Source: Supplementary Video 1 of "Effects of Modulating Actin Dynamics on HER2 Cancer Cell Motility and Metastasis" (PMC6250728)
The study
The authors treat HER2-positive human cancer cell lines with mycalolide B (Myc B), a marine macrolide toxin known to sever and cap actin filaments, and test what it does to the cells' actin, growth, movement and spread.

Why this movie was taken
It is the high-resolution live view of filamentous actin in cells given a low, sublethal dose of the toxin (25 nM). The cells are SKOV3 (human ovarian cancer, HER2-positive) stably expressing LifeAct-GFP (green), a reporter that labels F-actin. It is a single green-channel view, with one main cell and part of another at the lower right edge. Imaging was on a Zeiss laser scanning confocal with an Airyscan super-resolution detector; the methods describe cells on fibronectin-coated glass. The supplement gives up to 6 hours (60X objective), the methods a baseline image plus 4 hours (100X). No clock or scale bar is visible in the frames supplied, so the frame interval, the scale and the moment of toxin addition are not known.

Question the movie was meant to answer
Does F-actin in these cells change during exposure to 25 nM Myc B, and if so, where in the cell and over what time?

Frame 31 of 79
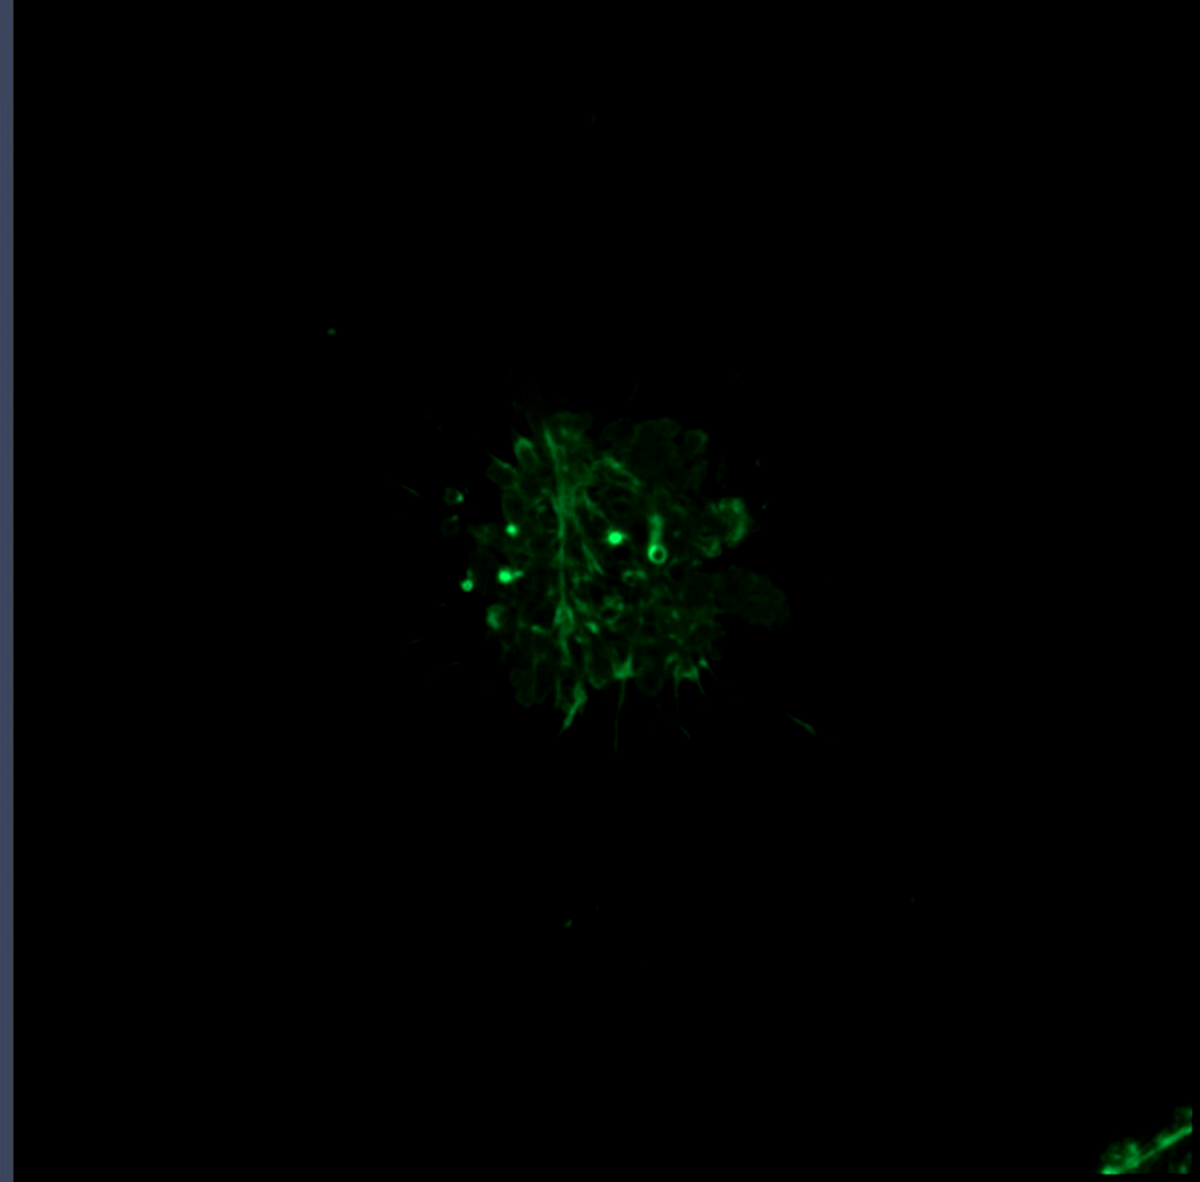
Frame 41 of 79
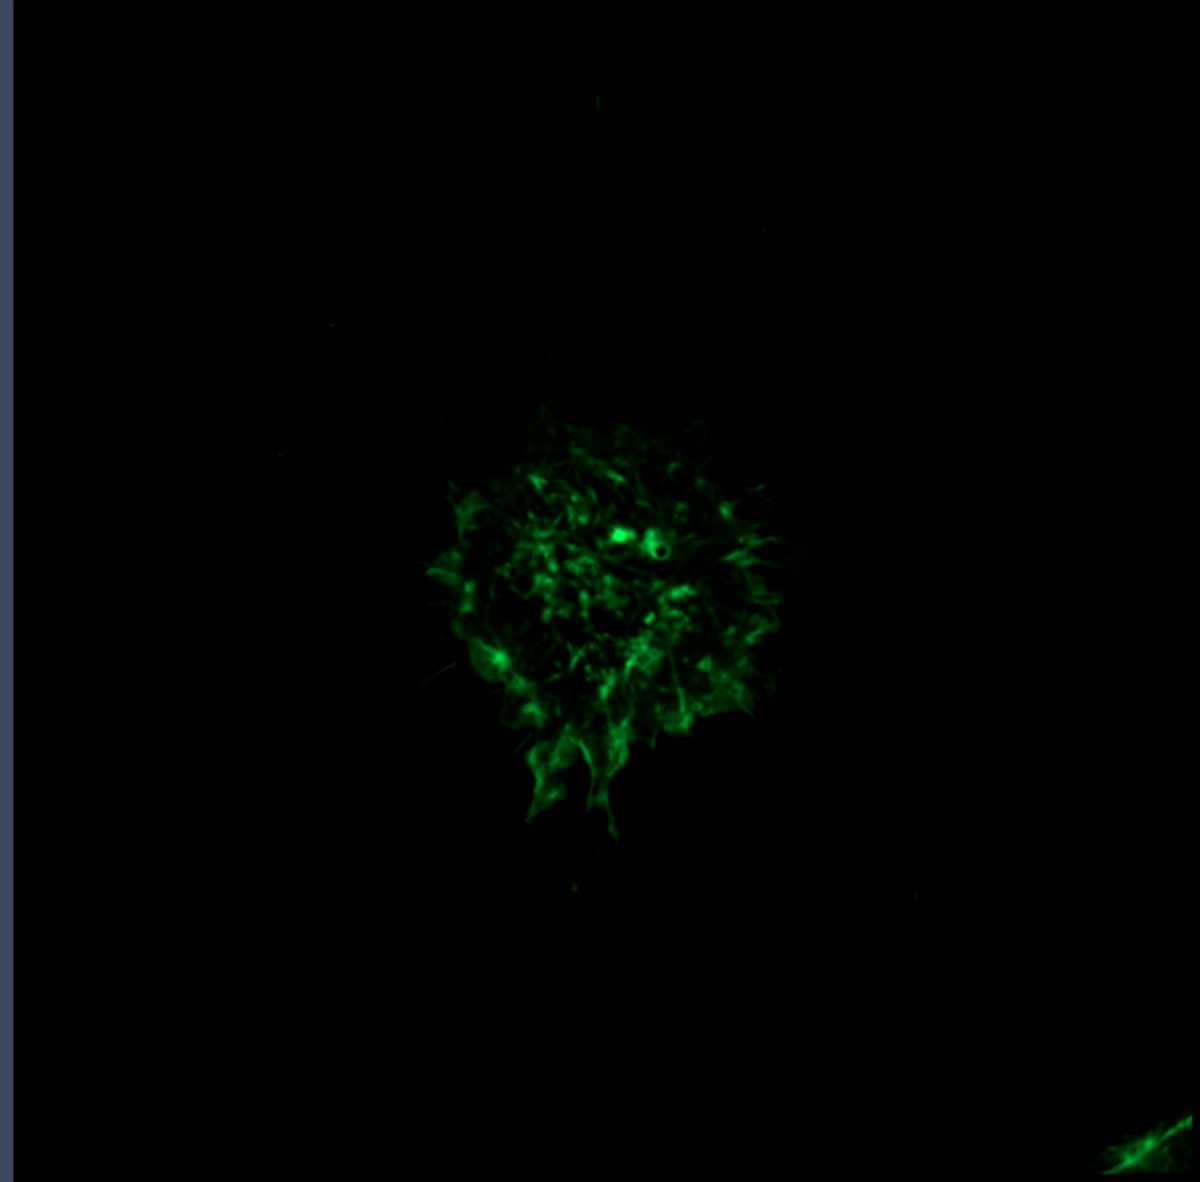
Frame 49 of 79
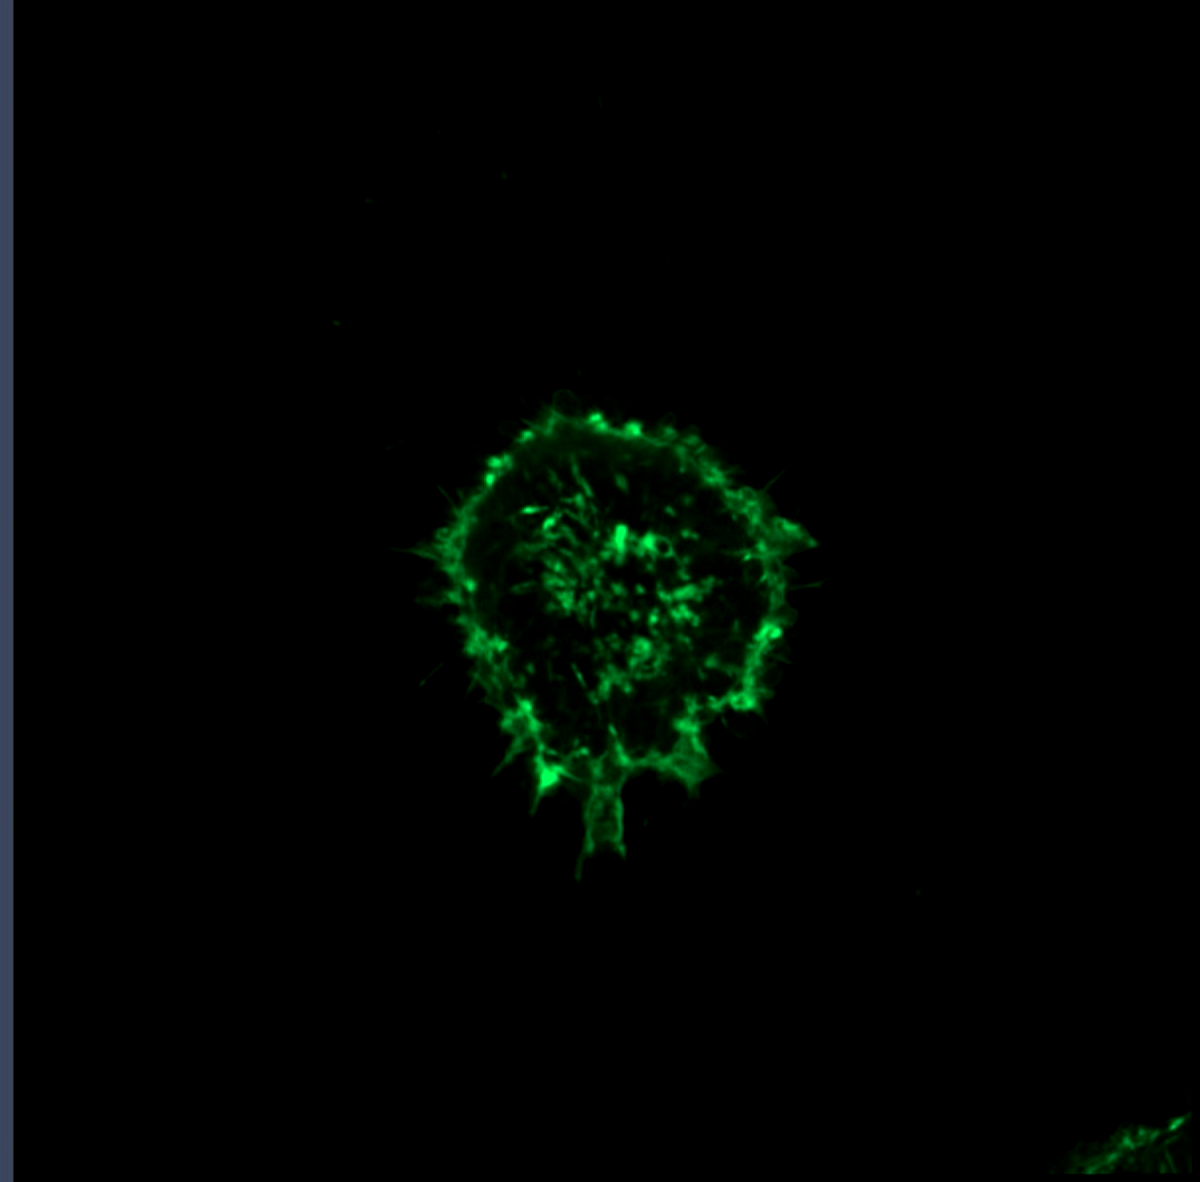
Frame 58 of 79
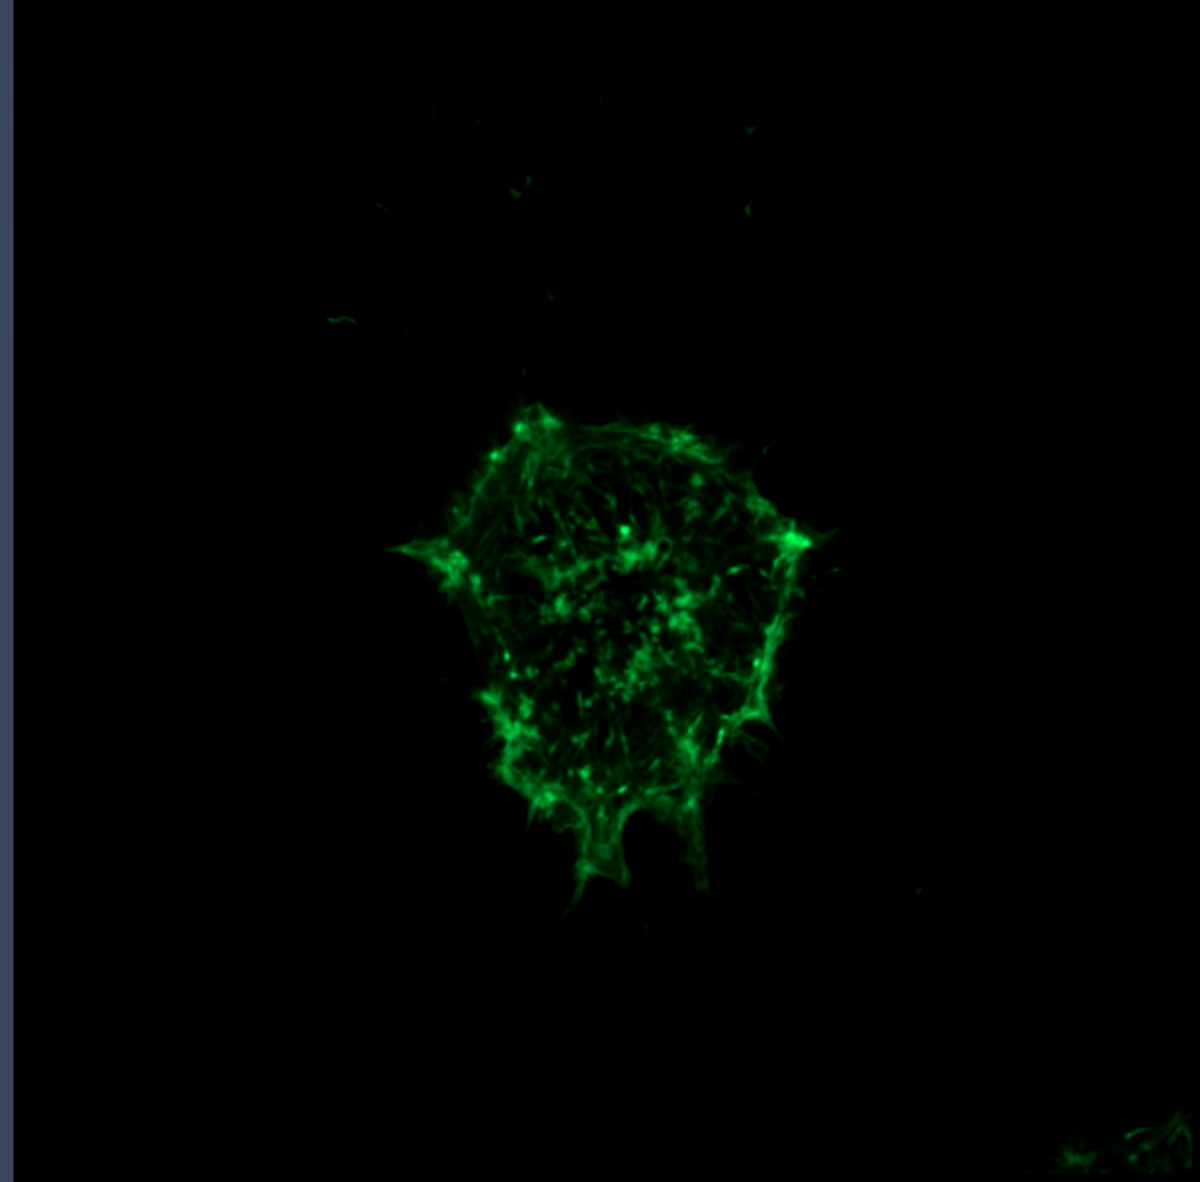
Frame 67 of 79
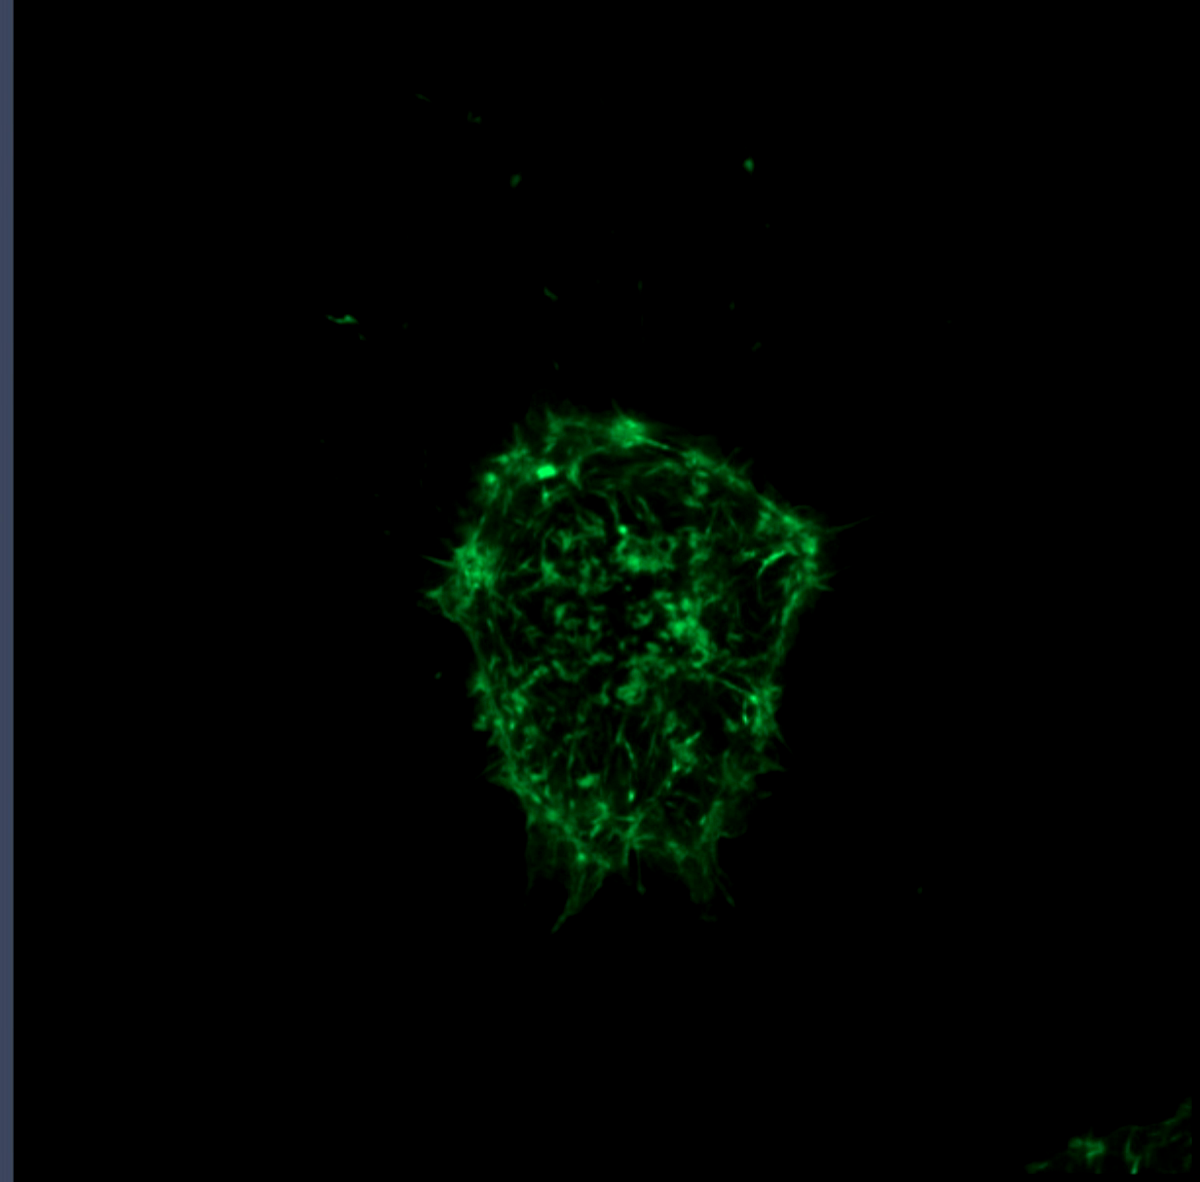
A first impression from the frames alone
The cell recovers spread area after near-complete collapse, but with a different actin architecture. Frames: the cell shrinks to its smallest outline near frame 27, then blebs, builds a cortical rim, forms edge bundles and corners, and re-spreads to about 60% of its starting area. No cell-spanning stress fibre returns. Established: mycalolide-type toxins sever filaments, cap barbed ends and bind monomers tightly, so spontaneous recovery is not the obvious expectation; no washout is described in the background. Inference: a finite toxin pool may be titrated onto actin, leaving enough free actin for Arp2/3-type networks but not for long bundles. Alternatively, the cell may make new actin. Some actin-binding toxins, such as cytochalasin D and swinholide A, are known to activate MRTF/SRF, and a toxin occupying the actin cleft that MRTF also uses could do the same. Recovery would then be an adaptive response rather than passive loss of drug.

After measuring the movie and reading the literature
Poisoned cancer cell collapses, then partly re-spreads
One cancer cell given a low dose of an actin-cutting sponge toxin shrank to a fifth of its starting footprint and then, with no described removal of the toxin, spread back to more than half of it with short actin pieces instead of long cables; in a separate film, one field of cells at the same dose also rounded up and re-flattened over a day, for a reason that was not tested.

What is missing first: there is no second scorable high-resolution cell at 25 nM, no exposure-matched control, and no measurement of toxin, actin synthesis or washout. Cause is therefore untested.

What is seen: in 1 of 1 fully visible cell the footprint falls to 0.20 of its start at frames 26-27 and climbs to 0.57-0.61 at frame 79, at every threshold. Total LifeAct signal falls to 13% and returns to about 55%. The cell passes through blebs, rim and corners. What returns is different: more filament pieces, but short, and none of the early long cables. Sharpness also dips at the minimum, so part of the dimming may be focus; the area change is not. The cut-off neighbour brightens while the main cell collapses and dims while it recovers. That rules out a shared lamp or display cause, but lends no second example.

The supplement shows the same cell. Its 1 h panel matches frame 58, placing the minimum near 25-30 min and the movie's end near 80 min by inference. It is larger at 2 h and rounder again at 4 h with fragments left behind. So in this cell the recovery is partial and perhaps temporary. The text describes collapse only, and the figure omits the minimum.

Repeats: in Video 5, one field of a 25 nM sheet, round bodies go 93, 551, 89; DMSO goes 87 to 25 without a peak. Bodies were counted, not followed. At 50 nM, 0 of 1 cell recovered by 102 min, after which focus is lost. The DMSO cell ends at its starting area. Against a real return to health, spheroids at 25 nM stay suppressed to 72 h (Fig. 5).

The likeliest reading is ordinary: a tight binder below saturation strikes, is then spread thin or lost, and remaining actin builds short networks. The density-dependent potency of mycalolide A fits. Toxin loss and titration cannot be separated here. The SRF idea has a published reporter increase at 100 nM and 3 h, but the onset of re-spreading looks too early for it. Contraction followed by relaxation may contribute.

The nearest opened paper, PMC6525181, suggests irreversible disruption. What is left as new is one cell's re-spreading with short filaments under nominal toxin and one field's re-flattening, already visible in part in the source's supplement. It matters mainly because 2-24 h 'sublethal' readouts here mix damage with recovery. Decisive test: many cells, re-dosed at the minimum, with and without cycloheximide.

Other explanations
1. Adaptive MRTF/SRF actin synthesis. For: 100 nM mycalolide A raised an SRE reporter at 3 h (PMC6525181). Against: re-spreading starts at about 25-30 min on the inferred clock, early for transcription and translation; dose and compound differ. Untested. Probability about 0.1 for onset, 0.25 for the day-long phase.
2. Toxin loss to serum, plastic or metabolism rather than titration onto actin. Fits Video 5; not separable from titration with these data. Against as sole cause: abnormal filaments and re-rounding at 4 h, Fig. 5 suppression to 72 h. Probability 0.2.
3. Contraction then relaxation: the rear brightens and edges pull in at f13-15, then blebbing and re-spreading. Against as sole cause: signal rises about fourfold after the minimum, though part of this may be focus. Probability 0.3 as a contributor.
4. Focus, bleaching or display. Area recovery below 0.05: shape evolves step by step and the neighbour runs out of phase. Intensity dip partly focus: 0.3.
5. Phototoxicity. The DMSO cell ends at 1.00-1.02 of its area from 47 to 137 min, after a threshold-dependent dip to 0.64-0.85 (cell touches the frame edge), but on another microscope; the sheet rounds without laser light. No exposure-matched Airyscan control. Probability 0.07.
6. Unrecorded medium exchange: none described, cannot be excluded. Probability 0.05.

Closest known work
Nearest opened: PMC6525181, mycalolide A in HeLa and MDA-MB-231. Same: filopodia lost and cells rounded within minutes yet attached; potency depends on cell density; SRE reporter up at 100 nM. Differs: disruption is suggested to be irreversible; later spikes hold tubulin, not F-actin; no F-actin-based re-spreading in the passages read. Left as new: re-spreading with short F-actin pieces under nominally continuous 25 nM mycalolide B, in one cell, plus re-flattening in one sheet field.
PMC6250728 (source, opened): same data, collapse only in the text, panels in Suppl. Fig. 2.
PMC13742516 (opened, about 2,300 characters only): latrunculin B lowers inferred MRTF/SRF activity; contrast for the transcription rival.
Not opened, abstracts in a check: PMC5070803 (stress-fibre-free actin network in latrunculin A and after washout), PMC4847871 (short- versus long-term cytochalasin B), PMC13110761 (mycalolide C also targets tubulin).
From memory, untested: transient latrunculin effects in serum.

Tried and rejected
First area threshold fragmented the cell around f33-45; replaced. A check returned nothing. Texture coverage in Videos 4 and 5 saturated at 1.0, unused. Using the neighbour as a second case was rejected: cut by the frame and out of phase. Video 2 after 102 min rejected as defocused. Lasting recovery of the main cell rejected because of the 4 h panel. Transcription as trigger judged unlikely on timing, not tested.

